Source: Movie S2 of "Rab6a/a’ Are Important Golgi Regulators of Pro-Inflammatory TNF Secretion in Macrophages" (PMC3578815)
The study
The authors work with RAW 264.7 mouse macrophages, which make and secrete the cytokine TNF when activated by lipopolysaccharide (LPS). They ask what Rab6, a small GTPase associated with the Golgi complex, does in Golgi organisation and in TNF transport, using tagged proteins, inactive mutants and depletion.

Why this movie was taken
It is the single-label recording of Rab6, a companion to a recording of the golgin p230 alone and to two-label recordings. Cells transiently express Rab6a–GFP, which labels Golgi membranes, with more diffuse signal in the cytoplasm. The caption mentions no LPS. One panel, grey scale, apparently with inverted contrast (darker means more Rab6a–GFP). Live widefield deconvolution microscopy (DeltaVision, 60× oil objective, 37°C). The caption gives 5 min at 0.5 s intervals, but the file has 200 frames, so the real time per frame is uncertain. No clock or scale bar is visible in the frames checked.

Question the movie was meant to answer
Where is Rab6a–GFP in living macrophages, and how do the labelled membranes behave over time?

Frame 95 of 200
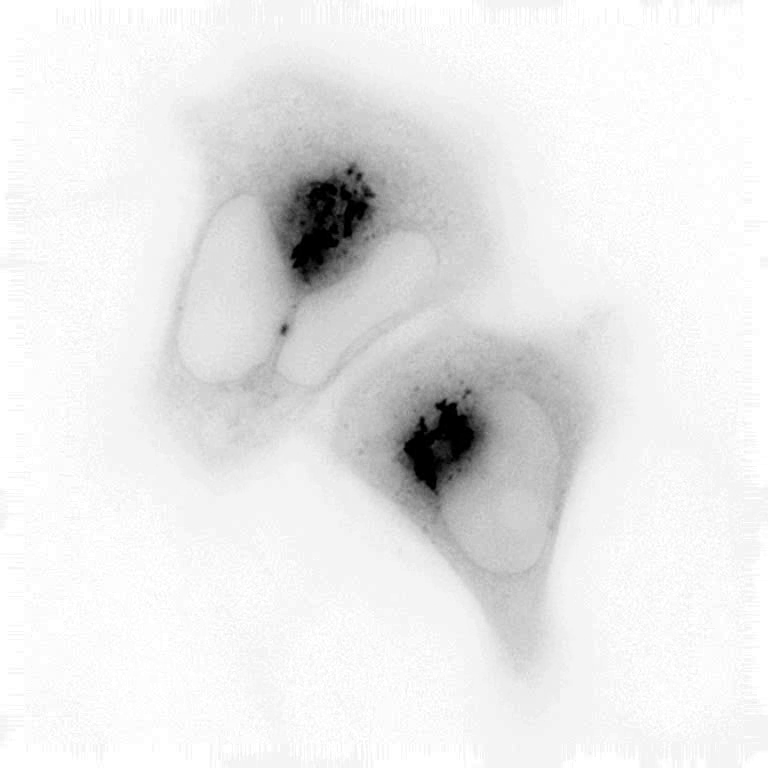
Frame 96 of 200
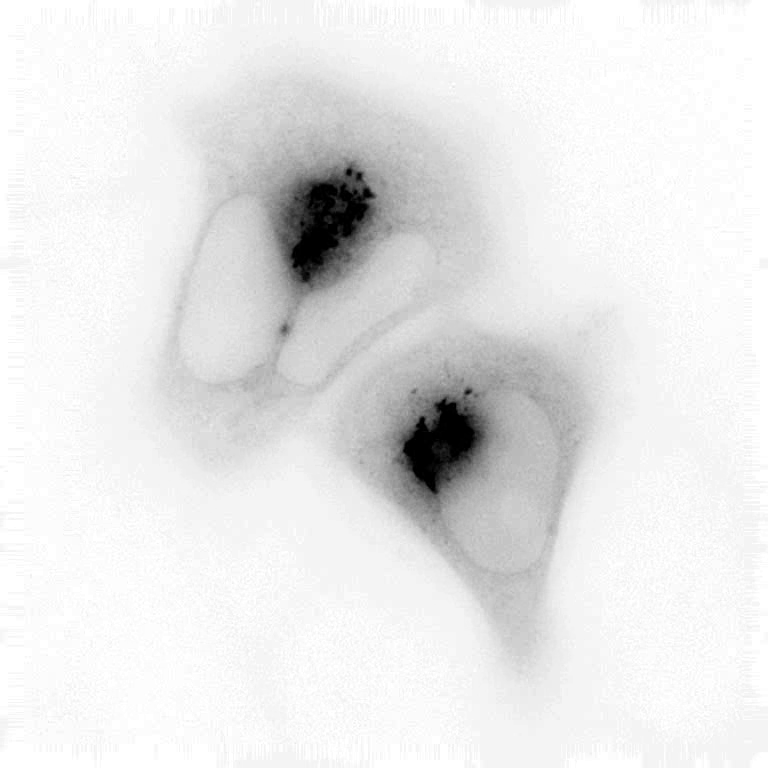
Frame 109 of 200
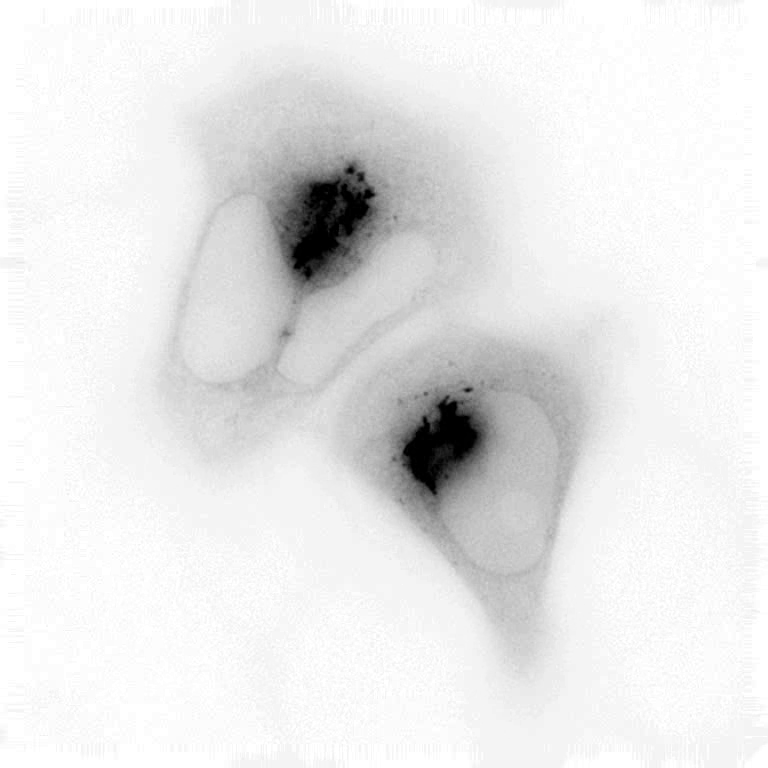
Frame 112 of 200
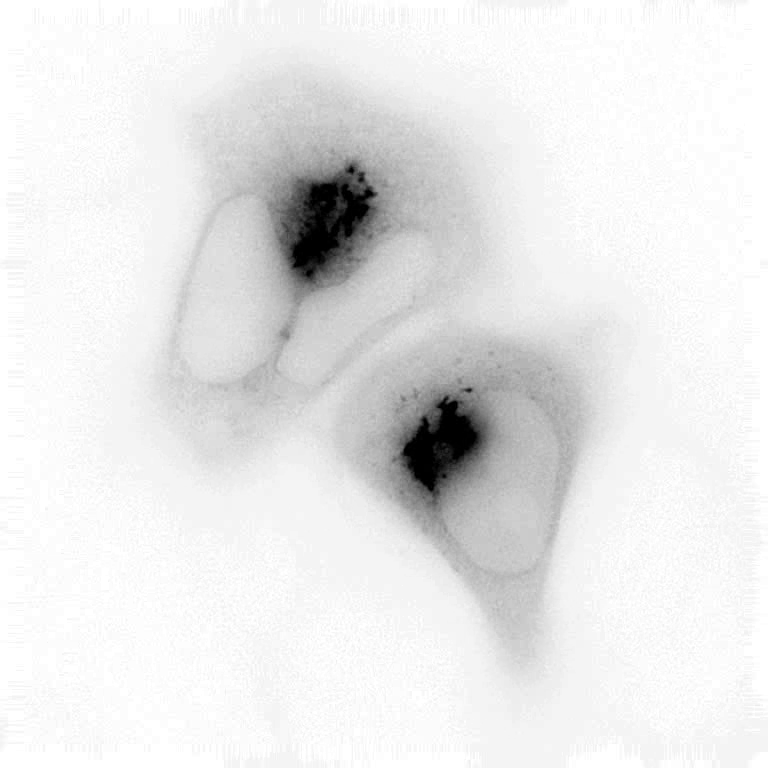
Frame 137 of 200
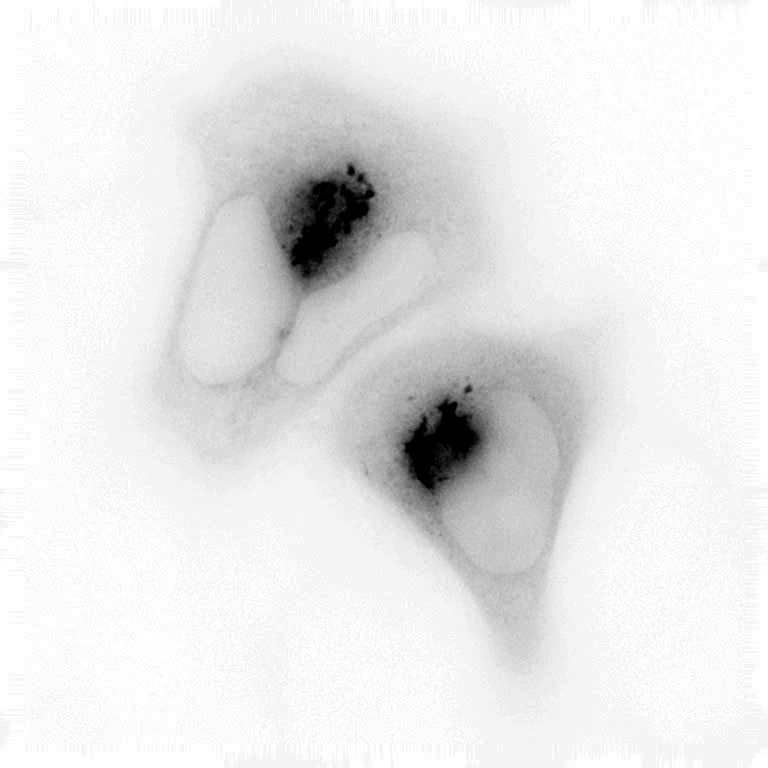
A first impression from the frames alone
A held Rab6a rod beside the nucleus keeps changing length and angle while small carriers set off next to it. Seen: puncta appear here around frames 86–95. One then holds its place while alternating between dot and rod (dot at 96–97, short rod at 103–112, dot or angular spot at 126–144, slanted rod from 177, continuous curved rod at 196–200). The notes traced two small carriers leaving from beside it (105–113 and 139–144). Known: RAB6 carriers in HeLa cells leave the Golgi at a few fission hotspots, often as tubules. Inference: this may be a tubule anchored just outside the Golgi, repeatedly stretched by motors and acting as a staging or departure site. Focus moved upward through the movie, so the first appearance at 86–95 may only mean that this plane was reached. A link from rod to departing carriers is not shown.

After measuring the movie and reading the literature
A small Golgi piece that keeps changing shape
Just outside the Golgi of one macrophage, a Rab6-labelled membrane piece stays in place while it turns and stretches, but it blurs out of focus for part of the movie and nothing shows that it is a special launch site for transport carriers.

First, what could not be tested: with one label and one changing focal plane, the movie cannot show what this body is, whether it joins the ribbon, or whether motors act on it. The claim rests on one body in one of two cells.

Seen: the lower macrophage has a small Rab6a-GFP body just outside the Golgi ribbon, at the rim of the nucleus. In frames 96-144 its centre varied by less than 2 px while it went from horizontal (112-122) through compact (123-129) to nearly upright (131-144). From 175 to 191 it stretched from about 9 to 16 px. One held dot in the same cell varied in length by 0.7 px.

Focus is the main complication. Golgi sharpness jumps at 95-96, 109-112, 144-145 and 195-196. The onset, the fade after 144 and the smooth rod at 196-200 match jumps. The stretch does not: length rises with frame (rho 0.80) and is unrelated to sharpness (rho 0.15). The body is weak in 9 of 26 frames of 145-170, so sameness across that gap is inferred. It is often beaded late, and its summed signal rises in 112-144; both favour some puncta joining it, and "one rod throughout" is not established.

The best reading, at about 55%, is a detached Golgi/TGN fragment or short beaded tubule, loosely tethered. Detached p230 pieces change shape in S1 and S6, 2 of 5 movies, by eye only. Rivals are puncta gathering at one place, and a tubule joined to the ribbon out of plane; the ribbon link is slightly but not exceptionally bright.

The departure-site idea is not supported. One carrier sat about 10 px away, then left (105-113); another is seen at 138-143 with unresolved origin. Small spots are no denser here than elsewhere around the Golgi (98 versus 93 +/- 46), and one tracked start is matched at 26% of positions. These tests are weak: the tracker missed a visible carrier and less than about 1.8-fold enrichment would be missed.

The source reports Rab6 tubules and carriers in general; Fig 7A prints frame 168 with its arrowhead elsewhere. Figs 1, 5 and 9 show Rab6a-GFP in fixed or drug-treated cells and do not show this. The nearest work I opened is RAB6 fission hotspots in HeLa cells, which lie on the Golgi edge. What remains new is one example of familiar Golgi behaviour, so interest is low.

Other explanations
1. Several puncta joining or replacing one another at one place (about 25%). For: puncta at 84-95, beads at 185-195, signal rising in 112-144 and weakly in 175-191. Against: one compact body in 96-144.
2. A tubule still joined to the ribbon out of plane (about 15%). For: the faintest point between rod and ribbon is slightly brighter than in matched positions, 144 vs 129 +/- 12 (96-144; 12% of positions as bright) and 131 vs 120 +/- 10 (172-200; 20%). Against: not exceptional, the rod's own blur may add to it, and no continuous link is seen by eye.
3. A special departure site (about 5%). For: 2 carriers near it. Against: small-spot density 98 vs 93 +/- 46 (96-144) and 47 vs 49 +/- 42 (172-195) at the lower threshold, and 46 vs 41, 21 vs 25 at the higher; 1 of 11 tracked starts within 12 px, matched at 26% of band positions. These tests have low power: enrichment below about 1.8-fold in 96-144 would be missed (inference from the SD), and the tracker missed the second carrier.
4. Pure focus artefact: not supported for the 175-191 stretch; accepted for the onset at 95-96, the fade at 145 and the smoothing at 196.

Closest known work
PMC5665954 (opened) is nearest: HeLa GFP-RAB6 vesicles leave at 6.4 +/- 0.4 stable Golgi fission hotspots (13 Golgi), where tubules form after fission is blocked. Same: Rab6 label, departures near a fixed place. Different: hotspots are on the Golgi edge and rest on many events; this body is separate in the image, with 2 nearby departures.
PMC3578815, the source (opened): Rab6 tubules and vesicles in macrophages; no such body described.
PMC4345966 (opened): in HSV1-infected HeLa cells GFP-Rab6 tubules also extend from smaller Rab6 domains. Different: infected cells, hours.
PMC13296370 (abstract only): Golgi satellites beside a ribbon in airway cells.
Left as new: only one example, in a macrophage, of a separate Rab6a body turning and stretching in place.

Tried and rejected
Departure enrichment by tracks and by spot density: none found, low power. Constant summed signal as evidence for one object: rejected by a check. Ribbon-link brightness: slightly high, inconclusive. First control-dot coordinates were wrong, corrected in a check. The upper cell's dot between its nuclei could not be measured (none early, 25 of 50 frames late). Pixel size and true frame interval could not be fixed, so values are in pixels and frames.

